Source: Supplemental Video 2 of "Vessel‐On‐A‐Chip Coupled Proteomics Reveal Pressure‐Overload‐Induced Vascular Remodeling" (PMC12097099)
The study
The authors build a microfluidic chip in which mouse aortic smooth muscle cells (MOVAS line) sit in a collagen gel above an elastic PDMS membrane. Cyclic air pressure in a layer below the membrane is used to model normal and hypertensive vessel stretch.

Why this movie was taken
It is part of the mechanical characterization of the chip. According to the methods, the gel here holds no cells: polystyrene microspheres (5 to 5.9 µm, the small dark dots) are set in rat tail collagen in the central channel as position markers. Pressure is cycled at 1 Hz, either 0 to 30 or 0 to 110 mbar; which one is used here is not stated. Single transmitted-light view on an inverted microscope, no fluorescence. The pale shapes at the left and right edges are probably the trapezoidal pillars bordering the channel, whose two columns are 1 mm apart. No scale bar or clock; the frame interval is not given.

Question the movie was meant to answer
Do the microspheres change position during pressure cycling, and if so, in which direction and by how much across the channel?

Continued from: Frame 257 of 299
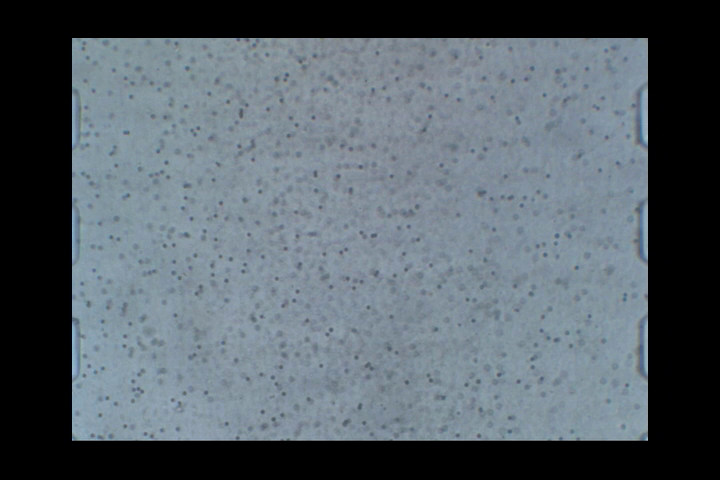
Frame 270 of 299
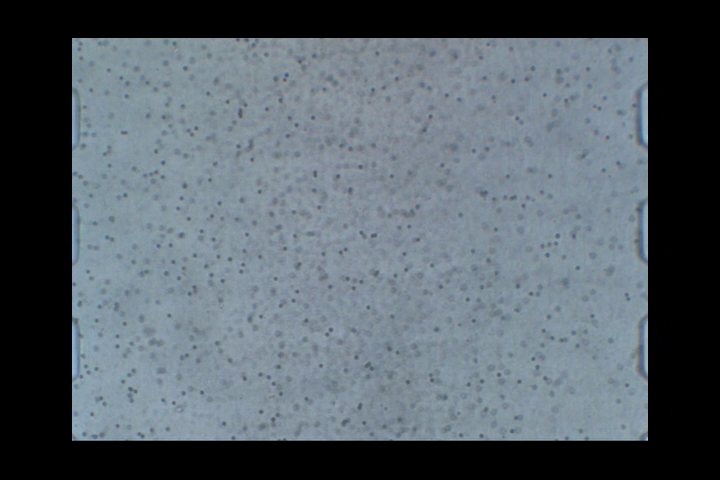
The collagen leaves its tenth inward state and is halfway through the next outward shift. Beads in both halves are fully inward at frame 257, have barely begun to release at 262 and are about halfway out at 267, the picture still showing at 270. The timing follows the previous release by about 28 to 30 frames, in keeping with the established rhythm.

Compared with 257, clearly moving beads toward the lower end of the channel sit about 7 µm nearer their pillars, up to 12, and those toward the upper end about 5 µm, up to 9 or 10, with left and right alike and the midline gel and pillars almost fixed. The two halves move together, and the difference along the channel is again probably one of timing. The gel is still partway out. Embedded muscle cells would probably still feel mainly crosswise, location-dependent strain, and no yielding is visible.

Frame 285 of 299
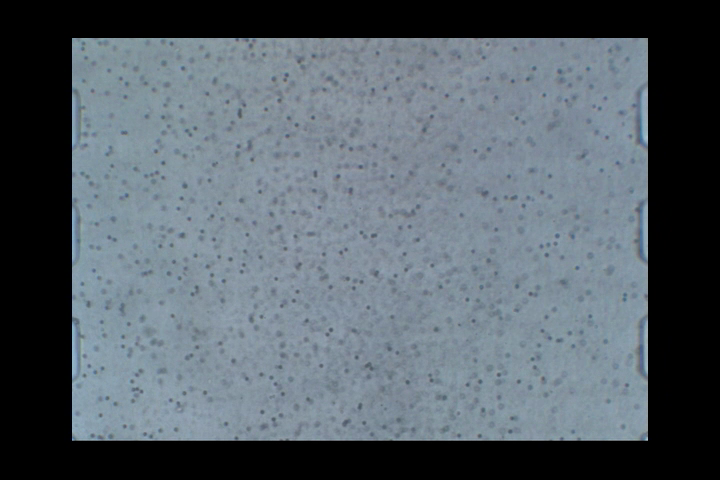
The collagen completes its outward excursion and returns inward, where it is caught partway. Beads in both halves are fully out at frame 272, so the gel at 270 was indeed only partway; they have barely begun to return at 277 and are about 60 per cent of the way inward at 282, still the picture at 285. The slight easing at 277 is the rounded start of the inward stroke.

At full outward displacement the short bead row beside the left pillars closes into a compact cluster, and it is reopening by 283, so the network again recovers its arrangement. Compared with 270, beads toward the lower end of the channel sit about 3 to 4 µm further inward, up to 8, while those toward the upper end show almost no net shift, on both sides alike. That fits an upper end slightly late in the cycle. The midline gel and pillars stay nearly fixed. Embedded muscle cells would probably still feel repeatable strain that varies with position.

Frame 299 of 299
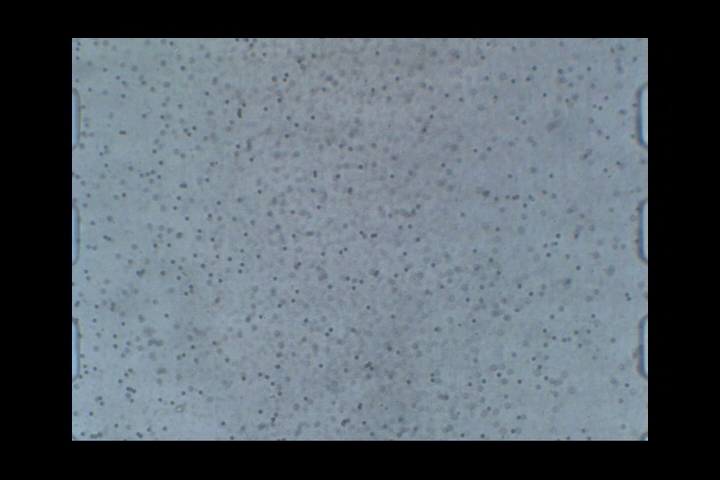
The collagen finishes its inward move and then makes most of another outward shift. Beads in both halves reach their furthest inward position at frame 287, have given back about a fifth of the excursion at 292 and are roughly three quarters of the way out at 297, where the movie ends. The short bead row beside the left pillars closes again, fitting reversible shear between depths.

Compared with 285, clearly moving beads toward the lower end of the channel sit about 7 µm nearer their pillars, up to 12 or 13, and those toward the upper end about 2 to 3 µm, up to 7 to 9, on both sides alike, with the midline gel and pillars almost fixed.

Across nearly eleven cycles averaging about 28 frames, beads come back to the same inward and outward positions to within a fraction of a micrometre, so embedded muscle cells would probably feel repeatable, mainly crosswise strain that depends on location. Which state is the pressurised one remains untested, because no pressure trace accompanies the beads.

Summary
This cell-free collagen gel stands in for the arterial smooth muscle layer. Air pressure presumably bends the membrane beneath, the attached network follows, and embedded beads report its displacement. The network moves alternately toward the midline (furthest in near frames 7, 37, 62, 92, 119, 147, 177, 202, 232, 259 and 287) and toward the pillars (furthest out near 22, 52, 77, 107, 134, 162, 192, 217, 247 and 274). One steady period of 27.9 frames fits the whole movie, close to 1 Hz if playback is near 30 frames per second. Frame 1 catches the gel about halfway inward, so it is no resting reference.

The recording shows a new image only every five frames, about 5.6 per cycle, so the holds, jumps and two-stage releases I described at first were repeated pictures. Because successive cycles are sampled at different moments, they can be combined into one: the gel moves inward over about a third of a cycle, rests there briefly, eases outward over a slightly longer time, and pauses for about a fifth of a cycle in the outward state. This is a rounded wave, not an abrupt step.

Beads return to the same extreme positions within a fraction of a micrometre through nearly eleven cycles, without visible tearing or drift. The gel therefore recovers elastically over this short recording.

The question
Yes, the microspheres change position, almost entirely across the channel: both halves move toward the midline, then back toward their pillars, as mirror images. Frames 52 (outward) and 64 (inward) show this well.

Assuming 1 mm pillar spacing, displacement is close to zero at the midline. In the most mobile beads it grows to about 10 µm at 125 µm from the midline and 21 to 23 µm between about 275 and 425 µm. It is still about 20 µm nearer the pillars, which themselves stay fixed. Beads that clearly move in the flanks typically travel 12 to 17 µm. Others, some of them sharp, move less than 2 µm beside far-moving neighbours. Motion along the channel is about 1 µm.

The movie clearly answers whether and in which direction. How much is answered only in projection, without a scale bar and with beads at unknown depths. It does not identify the pressurised state or the pressure range.

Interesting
1. Displacement rises steadily outward from the midline, then levels off. If it is mechanical, the middle of the gel shortens and lengthens crosswise by about 5 to 8 per cent each cycle, while the outer flanks change less except close to the pillars. The pattern is certain, its meaning less so. The microscope looks through the membrane, so a bowed membrane could refract the light and shift bead images in the same pattern. Midline beads show no clear change of sharpness that would reveal vertical motion. Track beads in three dimensions with recorded pressure, then map smooth muscle markers by position.

2. Neighbouring beads move by anything from almost nothing to over 20 µm, and a compact cluster beside the left pillars opens into a row and closes again. Depth-dependent movement is likely, so cells might sense shear as well as stretch, although optical shift would also depend on depth. Measure displacement at known depths, and compare cell alignment and focal adhesions there.

3. The response is not lopsided: all four quarters of the field reach the same largest excursion. The lower end of the channel runs ahead of the upper by about three frames, roughly a tenth of a second, on both sides, which made net shifts look uneven in single comparisons. The paper's other movie, of a cell-filled channel, shows a similar lag, so row-by-row camera readout is the likelier cause; pressure travelling along the channel remains possible. Turn the camera by 90 degrees to tell them apart before reading any regional difference as biology.

